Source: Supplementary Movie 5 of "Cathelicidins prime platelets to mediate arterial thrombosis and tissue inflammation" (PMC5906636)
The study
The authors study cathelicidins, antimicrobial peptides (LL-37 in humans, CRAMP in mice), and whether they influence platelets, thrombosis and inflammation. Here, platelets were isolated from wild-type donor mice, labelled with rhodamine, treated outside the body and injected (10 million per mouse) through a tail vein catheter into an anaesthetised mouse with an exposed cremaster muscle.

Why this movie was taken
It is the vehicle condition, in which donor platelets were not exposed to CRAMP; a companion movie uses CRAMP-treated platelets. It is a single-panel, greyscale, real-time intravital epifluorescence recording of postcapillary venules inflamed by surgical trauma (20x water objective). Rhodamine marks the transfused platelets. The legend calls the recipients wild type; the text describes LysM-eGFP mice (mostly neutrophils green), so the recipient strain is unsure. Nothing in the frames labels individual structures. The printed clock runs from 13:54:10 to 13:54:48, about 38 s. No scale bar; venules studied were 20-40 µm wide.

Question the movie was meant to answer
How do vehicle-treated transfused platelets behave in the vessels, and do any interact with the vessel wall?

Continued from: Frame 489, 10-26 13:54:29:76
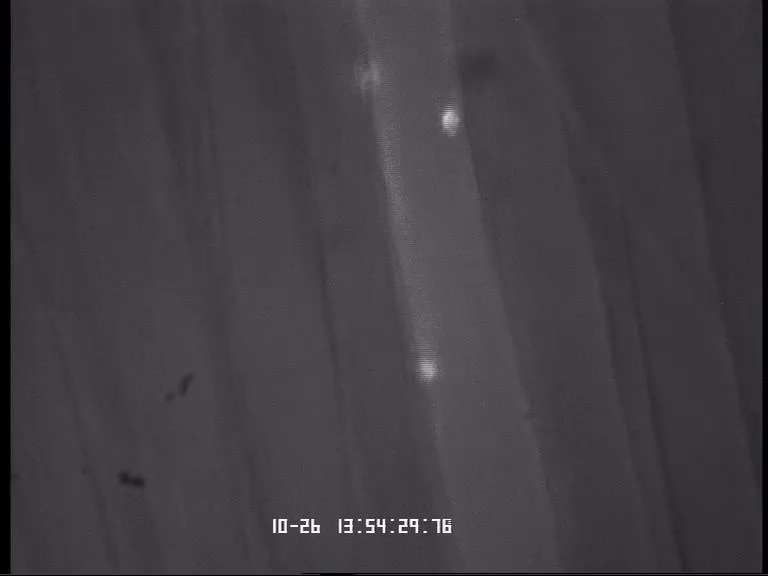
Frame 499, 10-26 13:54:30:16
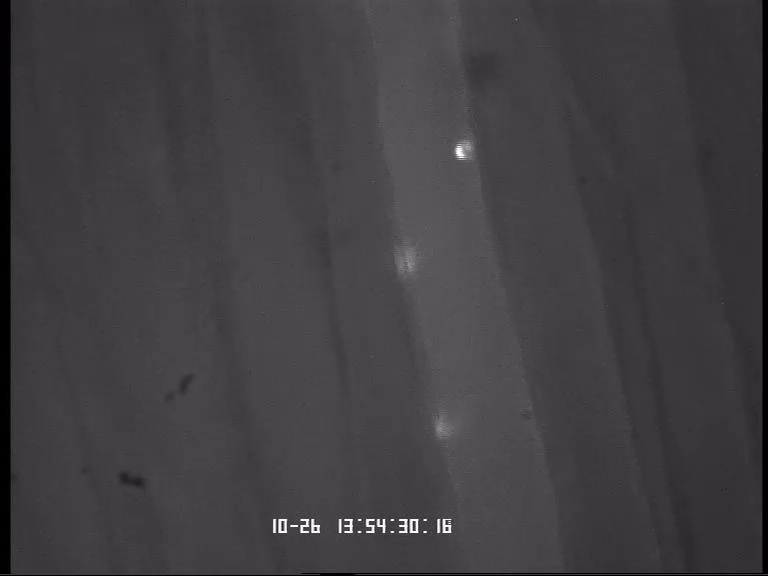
The endothelium keeps braking three platelet-bearing bodies, and bodies following one wall slow at the same places. The body on the solitary side has lost its earlier speed and creeps fairly steadily, about 0.3 vessel widths in 0.4 s (roughly 15–35 µm/s). The leader on the opposite wall creeps, skips nearly 0.4 widths around 29:84–29:92, then slows to roughly 15–40 µm/s on the downstream stretch that braked earlier bodies. The body behind it smears along the wall and, if the compact body now there is the same one, covers nearly two widths by 30:08, averaging roughly 120–280 µm/s. It then creeps again just where the leader had paused about 0.6 s before. Sparse bonds failing and re-forming, probably P-selectin–PSGL-1 or GPIbα–von Willebrand factor, fit these skips; the repeated stopping places suggest that bonds form more readily, or shear is lower, on particular stretches.

The solitary body, now in sharper focus, resolves into a bright lobe and a dimmer, ring-like remainder, together 5–10 µm across. That modestly strengthens the case for a leukocyte carrying a platelet, though a small cluster or optical ring remains possible. Its bright lobe stays mostly on the lumen-facing side, so true rotation is not shown. None arrests firmly or gathers an aggregate.

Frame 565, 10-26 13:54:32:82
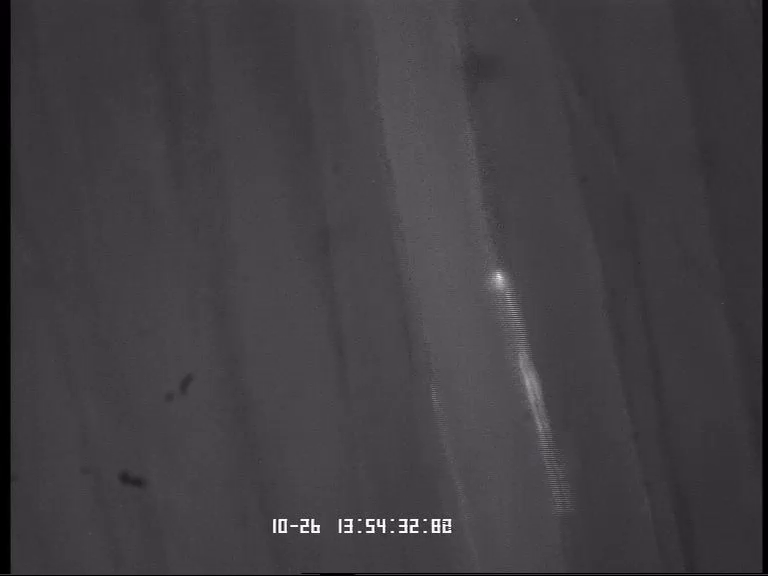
The endothelium on the solitary side brakes three bodies in turn and holds none. The lobed body from 30:16 accelerates, then brakes to roughly 13–26 µm/s at 31:0–31:2 on the downstream stretch, and at 31:28 smears away and is gone, so its hard stop was not a step towards firm adhesion. A dimmer, defocused body behind it creeps only about a quarter of a vessel width in about half a second, then skips to that same downstream stretch by about 31:6. The newcomer near the entry moves only about 0.15 widths between roughly 31:04 and 31:52 (about 6–12 µm/s). It then averages 50–105 µm/s, slows to 25–50 µm/s, and speeds up again by 32:82, as expected of a few bonds failing and re-forming.

On the opposite wall the follower catches the leader where the leader has slowed: from 30:4 to 30:56 two bright spots travel side by side, about 4–8 µm apart. Both have gone by 30:64, replaced by a smear, so wall braking can bring platelet-bearing bodies together without making a lasting aggregate.

The streak now starting at the slow body spans nearly three widths, in keeping with flow near 1 mm/s. It could be another platelet passing or this body's release; its next position should separate them.

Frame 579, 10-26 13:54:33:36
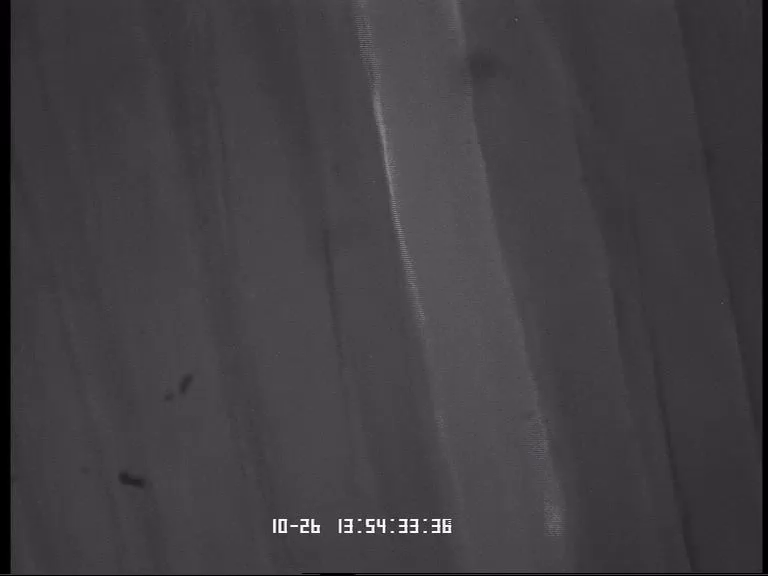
The body on the solitary side stayed lightly tethered, so the streak ahead of it at 32:82 was another platelet passing, now gone with nothing left attached. The body instead continues as one compact signal, moving about 0.6 vessel widths to roughly 32:96, averaging 75–155 µm/s. It advances a similar distance by about 33:1x, then slows to roughly 40–80 µm/s as it reaches the downstream stretch that braked two bodies at 31:2–31:8.

By 33:36 only a faint smear about one vessel width long runs downstream from its last position. That suggests a skip or final release as its few remaining bonds fail, probably P-selectin–PSGL-1 or GPIbα–von Willebrand factor; the dimness fits fast motion, though defocus may contribute. Its predecessor at 31:28 left from the same place.

On the opposite wall, signal that had just entered becomes a thin, sharp streak over three vessel widths long, its front moving at roughly 1–2 mm/s. It hugs the endothelium yet shows no braking, so capture remains selective even beside the wall. No firm arrest or aggregate appears.

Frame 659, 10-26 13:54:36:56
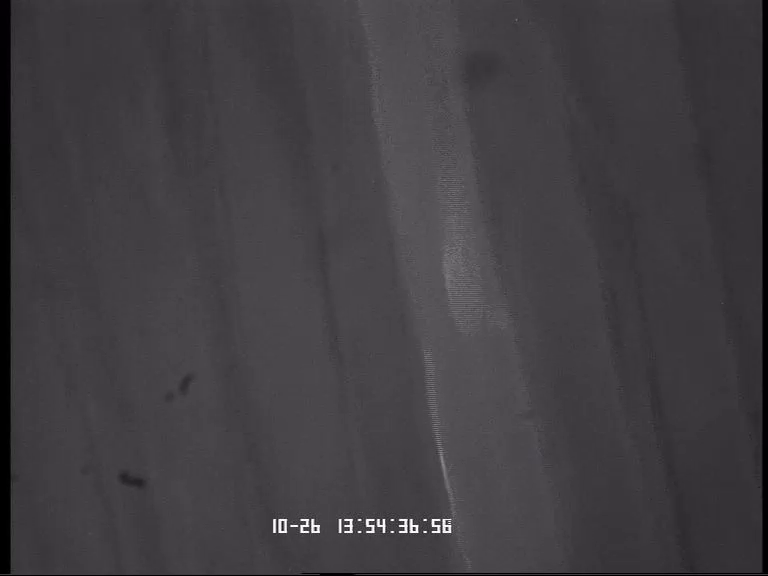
The endothelium keeps slowing some platelet-bearing bodies while others stream past, and no large body stays. One body on the solitary side, if the same throughout, follows its wall from about 33:6 to 35:5 in a stop-and-go pattern. It brakes to roughly 20–45 µm/s near 34:0 and 15–35 µm/s near 34:8, with faster runs between, and creeps again on the downstream stretch. On the opposite wall a bright body arrives in fast flow, or by a long skip, around 34:9–35:1, then brakes to roughly 30–60 µm/s on its own downstream stretch before it is lost near 35:6. Abrupt slowing of this kind fits new bonds forming, perhaps P-selectin–PSGL-1, in flow near 1 mm/s.

A tiny, platelet-sized spot creeps along the solitary side at only about 6–13 µm/s near 35:2–35:5. A bright, lobed body catches up with it, lies almost touching it at about 35:68, then skips away by about 35:9. A spot of similar size continues to creep at roughly 25–50 µm/s, so the contact did not build a lasting cluster if this is the same spot.

The broad, diffuse signal over the lumen at 36:56 is probably a defocused body moving quickly on the curved wall or in the lumen, not a thrombus. Across from it, a sharp streak passes uncaptured at roughly 0.8–1.9 mm/s.

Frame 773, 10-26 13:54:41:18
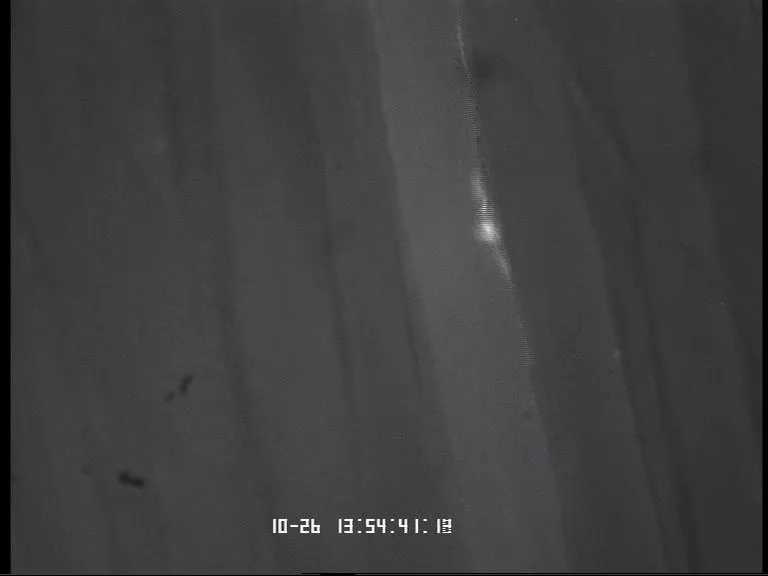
The endothelium of both walls keeps slowing new platelet-bearing bodies, and still none stays. The diffuse lumen signal and sharp streak from 36:56 are gone by 37:28, supporting the reading of moving bodies, not thrombus. One platelet-sized spot creeps no more than 2–3 µm along the solitary side during about 0.6 s near 37:3–37:8, and another holds its place at the upstream edge of the opposite wall from about 39:2 to 39:8; both then vanish.

On the streak's wall, a compact body slows to roughly 10–20 µm/s near 38:2–38:5, on a stretch where several earlier bodies paused, then skips about 0.8 vessel widths and leaves by about 39:4. A second follows nearer the lumen at a fairly steady 130–270 µm/s, so it needed no release to leave view.

Along the opposite wall a leading body almost pauses near 40:0–40:3 and skips, and its companion then almost pauses on nearly the same stretch until about 40:96. This repetition favours a local wall property, through denser P-selectin or von Willebrand factor or lower shear. The companion then smears downstream, so the extension now behind the leader is most simply the companion closing up; a fast platelet passing may add to it, since a thin streak lies upstream. A growing aggregate is not shown.

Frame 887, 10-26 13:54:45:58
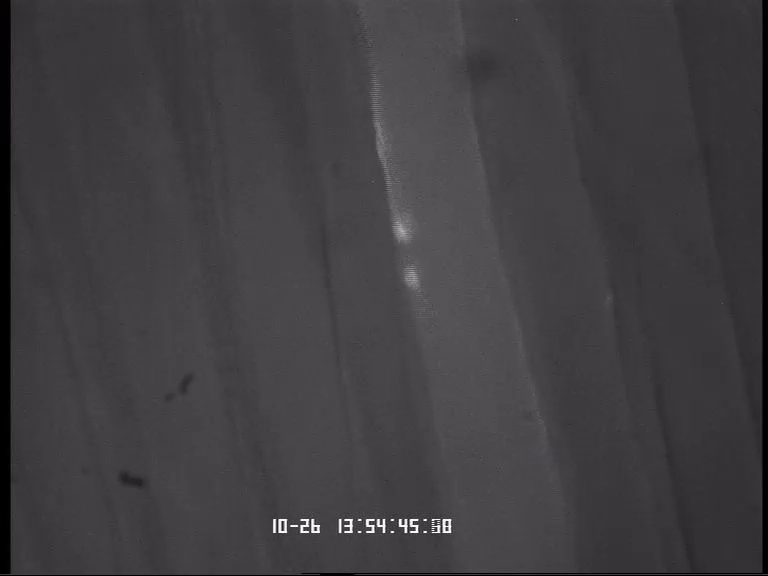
The wall brings two platelet-bearing bodies together, carries them on as a pair, and keeps neither. Just after 41:18 two bright bodies lie side by side, about 4–8 µm apart, so the companion has caught up. They merge into one lobed signal, cover about two vessel widths at roughly 55–110 µm/s, and slow on the downstream stretch near 41:84–42:0. They smear at about 42:1 and are gone by 42:2, an abrupt exit from the place where earlier bodies also left. In sharp focus the signal shows two or three spots on a dimmer, cell-sized patch. Because it formed from two bodies, the spots alone no longer argue for one leukocyte carrying platelets; two small clusters, or leukocytes with platelets, rolling together fit as well.

During the lull only fast streaks and faint traces appear, probably platelets in free flow. From about 44:4 a dim body creeps in along the opposite wall, skips after 44:98, and brakes to roughly 20–35 µm/s near 45:3–45:6 on a stretch where earlier bodies paused. A second body, entering later, runs up behind it, so two bodies now sit half a vessel width apart there. A streak behind them suggests a faster platelet. Nothing firmly adheres.

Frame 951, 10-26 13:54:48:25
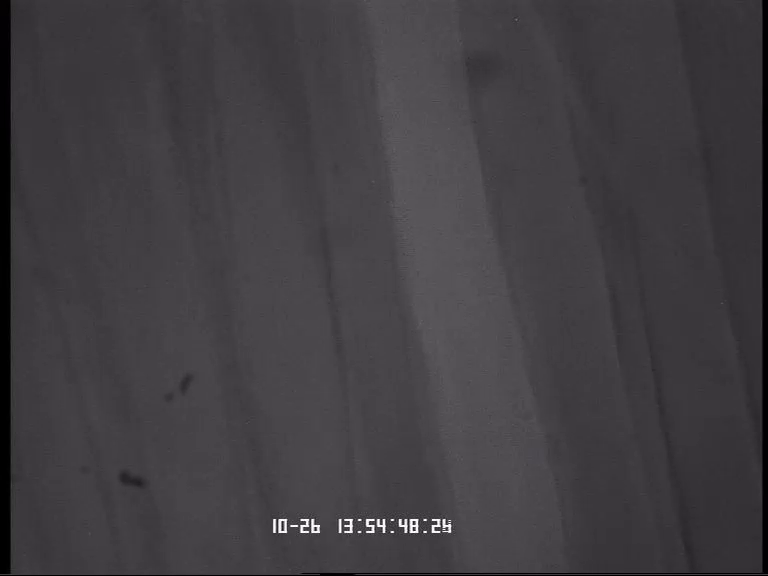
The endothelium slows two platelet-bearing bodies on the same wall, then keeps neither. They are two bodies, not one skipping: their gap changes as each slips in turn, from about half a vessel width to one and, once the leader runs off, nearly two. The leader averages roughly 50–100 µm/s and the follower 35–75 µm/s, and between about 46:1 and 46:4 both creep at only 15–35 µm/s. The leader then speeds away from the downstream stretch by about 46:5. The follower rolls on into that same stretch by 46:64 and is reduced to a smear within 0.08 s, so its bonds, perhaps P-selectin–PSGL-1 or GPIbα–von Willebrand factor, probably failed there too, unless focus was lost.

A faint, diffuse signal then travels along the opposite wall, slows downstream near 47:8–48:1, and fades by 48:25. The venule ends without clearly detectable donor platelets. In this vehicle-treated recording, wall contact is therefore frequent but reversible, with no lasting adhesion or thrombus visible. Whether the larger bodies bound the endothelium directly or rode on leukocytes remains unresolved.

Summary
Surgical trauma makes cremaster venules display P-selectin, which supports leukocyte rolling (PMC4396399); von Willebrand factor is probably shown too. Short-lived bonds then tether platelets and leukocytes while flow pulls them away. From 13:54:10 to 13:54:48, rhodamine-labelled bodies arrive intermittently and travel in two ways. Some stream past as streaks at roughly 0.6–2 mm/s (23:58, 29:28, 36:56). Others creep along either wall at about 10–200 µm/s, with near-stops and skips. Different bodies on the same wall, seconds apart, slow on the same stretches far more often than chance allows, and many speed away from the same downstream place (22:98, 31:2, 33:3, 46:6). Bodies present together do not generally speed up in step, although three do near 18:2, so the wall, or local flow beside it, seems to set much of the rhythm. Platelet-sized spots are also held, for about 2.8 s until 13:6 and about 0.5 s near 27:0 and 37:5. Bodies sometimes meet (30:56, 41:2) but form no lasting aggregate. The molecules are inferred; speeds assume a 20–40 µm wide venule.

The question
Vehicle-treated donor platelets pass freely or contact the wall briefly. The movie shows interaction clearly: slow travel beside fast flow (22:98, 29:28–29:76), a body braked after arriving in fast flow (29:1), and platelet-sized spots held and then lost. Every contact seen is reversible, the longest lasting about 2.8 s, and no thrombus forms. Direct platelet binding is likely for the tiny spots, which match single platelets and have no visible carrier; for the larger bodies, carriage on rolling leukocytes cannot be excluded, and defocus may hide dim platelets. In the companion recording of CRAMP-treated platelets, some bright bodies stay almost in place for up to about 10 s, which no body does here. With one venule of different shape in each condition, this only suggests that CRAMP prolongs contact.

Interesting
1. Two size classes appear: spots about 1–2 µm across and bodies several times larger and brighter, some with lobes on a dimmer patch (30:16). The larger ones may be leukocytes carrying platelets or small clusters, and two of them can join (41:2). Confidence is moderate. Two-colour imaging with Ly6G or CD45, neutrophil depletion and PSGL-1 blockade would test it.

2. Braking recurs on particular stretches of each wall (for example 18:6, 29:5, 30:1 and 38:3 on one side). The recurrence is well supported; its cause is not. Patchy P-selectin or von Willebrand factor, bulging endothelial cells or lower local shear could each do it. Mapping stops against staining and measured near-wall flow, then blocking P-selectin or GPIbα, would separate these.

3. Along the same wall, some bodies are slowed while others pass at least ten-fold faster (23:76, 32:82). Donor platelets may differ in activation after isolation, or fast ones may lie just beyond bond reach. Sorting donor platelets by surface P-selectin before transfusion, plus depth-resolved imaging, would test this.

